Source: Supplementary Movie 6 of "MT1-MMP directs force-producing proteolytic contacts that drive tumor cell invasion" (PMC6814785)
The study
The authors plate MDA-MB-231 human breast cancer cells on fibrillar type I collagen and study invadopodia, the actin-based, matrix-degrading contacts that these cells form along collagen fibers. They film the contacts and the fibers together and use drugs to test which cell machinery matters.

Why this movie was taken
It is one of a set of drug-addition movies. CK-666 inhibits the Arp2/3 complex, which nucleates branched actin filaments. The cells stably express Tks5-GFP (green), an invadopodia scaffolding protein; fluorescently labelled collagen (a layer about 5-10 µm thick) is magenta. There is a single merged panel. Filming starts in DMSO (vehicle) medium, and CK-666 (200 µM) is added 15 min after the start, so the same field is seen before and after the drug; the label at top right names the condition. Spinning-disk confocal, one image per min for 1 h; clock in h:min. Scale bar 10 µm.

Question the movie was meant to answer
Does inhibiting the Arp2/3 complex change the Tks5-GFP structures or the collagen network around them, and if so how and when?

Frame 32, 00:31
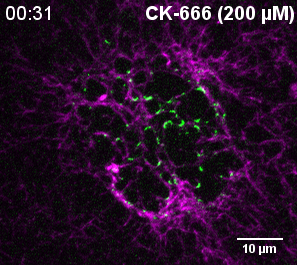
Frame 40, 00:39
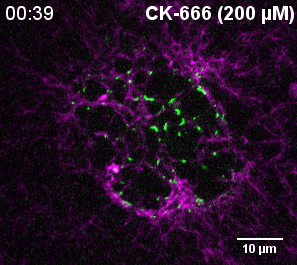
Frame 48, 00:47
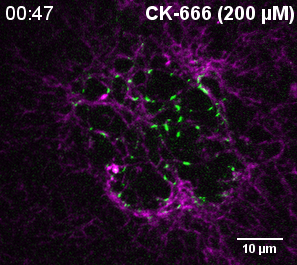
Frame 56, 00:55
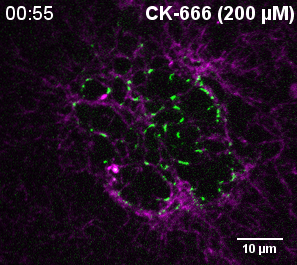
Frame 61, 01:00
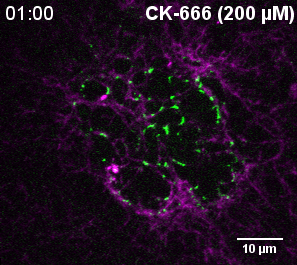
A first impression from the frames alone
A Tks5 contact elongates along one straight fiber under CK-666 without bending it. Seen: a Tks5 spot appears on the relaxed strand around 00:34, becomes a straight bar by about 00:41, and reaches roughly 2-3 µm by 00:54-00:58 before looking segmented at the end. The strand does not bow into an arc. Established: CK-666 inhibits Arp2/3, while other nucleators and membrane or adhesion links can remain. Inference: lengthening along a fiber and bending the fiber may be separable steps, with branched actin needed mainly for bending. This is the cleanest contact for that test because it starts from almost nothing, well after drug addition.

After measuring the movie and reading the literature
One contact lengthens despite Arp2/3 drug
In one cell treated with a drug against branched actin, one tiny invasive contact still grew along a collagen strand from under 1 to about 2.2 micrometres, but the strand also moved and curved slightly, so this single case cannot show that contact growth and fibre bending are separate steps.

First, what could not be tested: there is no actin or Arp2/3 label, no second CK-666 movie, no formin inhibitor and no z data. The mechanism is untested, and the count is one bar in one cell.

What is seen. Eighteen minutes after CK-666 was added, a Tks5 spot appears on a thin collagen strand that carried none in the five frames before. It grows from 0.8 to about 2.2 µm at half maximum by frames 54-59, about 0.08 µm/min in the main phase, and its signal rises about seven-fold before falling. Drift, repeated frames and bleed-through do not explain it.

The claim that the strand does not bow is only partly right. With the same measure, collagen under 2.5-5 µm contacts in DMSO, untreated and Y-27632 cells has median curvature 0.57, 0.45 and 0.41 per µm, near the paper's 0.44. This strand is much flatter. But by circle fit it goes from 0.02 at frame 42 to 0.13-0.22 at frames 44-54, a quadratic fit peaks earlier at 0.16, and the bar itself bows to 0.45 at frame 52. The strand also travels: up by 1.5 µm at its left end, then down by 1.1-1.2 µm beyond the bar's right end, where a collagen clump moves away. End-driven motion is the simpler cause, inferred; a weak push by the bar is not excluded.

Does it separate elongation from bending? No. Under CK-666, 4 of 30 small-starting tracks gained at least 1 µm, against 13 of 33 in the untreated, GM6001 and Y-27632 movies (p=0.025 with one cell per condition). The paper's mean over 190 invadopodia is -0.006 µm/min against 0.12 in mock. So the drug mostly stops elongation as well. Contacts on flat fibres were not more common after the drug (1 of 10 object-frames against 1 of 24 in DMSO). My tracker's median slopes are near zero in all conditions and so do not test the mean.

What is left. The nearest paper is the source itself. It shows this same cell without mentioning the bar, and its ~2 µm size cut-off would probably leave out contacts born this small. Its model also predicts no force on a straight fibre, so low bending needs no special drug effect. PMC7480108 proposes straight, weakly pushing contacts in another cell line. I commit to residual Tks5 accumulation on a thin strand moved largely by its ends (about 60%); separable steps about 12%.

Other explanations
1) Elongation and bending are separable, branched actin being needed only for bending (about 12%). For: 1 bar of 1 grew at about 0.08 µm/min with low fibre curvature. Against: 26 of 30 small-starting tracks did not gain 1 µm; the paper's mean elongation under CK-666 is -0.006 µm/min in 190 invadopodia; strand and bar did bow weakly; low fibre curvature (<=0.16 per µm) was found in 1 of 10 short object-frames under CK-666 and 1 of 24 in DMSO, with equal medians of 0.60 and 0.63, so the drug did not visibly yield a class of contacts on flat fibres.
2) The bar does push weakly, and the low curvature reflects a flat start (about 15%). The paper's model says force vanishes on a straight fibre. For: curvature rises while the bar grows. Against: the largest displacement lies off the bar. A DMSO contact in this cell grew 0.7 to 3.1 µm in 8 min as an arc of 0.4-0.7 per µm, but its starting fibre curvature was not matched.
3) A pre-existing contact tilting into focus (about 8%): gradual gain and a strand visible throughout speak against it; z data are not available, and whether the panel is a projection is not stated in the text I read (stacks of 11 planes, 0.5 µm).
4) Drift, bleed-through or display artefact (about 5%): drift at most 0.35 px; isolated green blobs show red 18 against 14 around them, though one lone blob read 22-39 against 16-20.

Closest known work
PMC6814785 (source, opened): nearest; same cell, drug and readout, mean elongation abolished, curvature-dependent force model. Left as new: one exception, a contact born after the drug and below the ~2 µm cut-off, on a nearly flat fibre. PMC7480108 (opened): straight TKS4-positive invadopodia in Hs578T cells with proposed reduced pushing capacity and merely collagenolytic function; the same idea of elongated contacts without much bending, but different cells and no CK-666 in the passages read. PMC4745666 (opened): linear invadosomes on collagen I with Cdc42 and Tks5 as minimal signature; no Arp2/3 inhibition in the passages read. PMC11316031 (abstract only): CK-666 inhibits branching unequally across Arp2/3 iso-complexes, so incomplete block is plausible. PMC11053316 (abstract only): formins and Arp2/3 in colorectal spheroid invasion; different structure.

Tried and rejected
Withdrawn from my first draft: the claim that my tracker confirms the paper's zero mean elongation. Its median slope is near zero in every condition (-0.008 CK-666, +0.009 DMSO period, -0.016 untreated, -0.005 Y-27632), so it does not detect known growth and that agreement means nothing. Also withdrawn: curvature that never tracks growth (circle fit rises in frames 42-50). Straightness as a drug effect: green-object median curvature 0.69 in DMSO (n=58) and 0.54 late CK-666 (n=33), fraction below 0.2 of 0.07 and 0.09; untreated 0.12, GM6001 0.17, CytoD 0.20, Y-27632 0.23, so straight objects are no more common with CK-666. Object-frames repeat, so no test was made. CytoD growers (7 of 15) would suggest actin-independent accumulation, but the 4 CytoD examples viewed were clumps, merges or dense-matrix spots. Green-red perpendicular offset changes sign, mostly below 0.4 px: uninformative. The automatic trace in a check jumped fibres and was discarded. A strand break at the end is suggested by fading, not resolved.

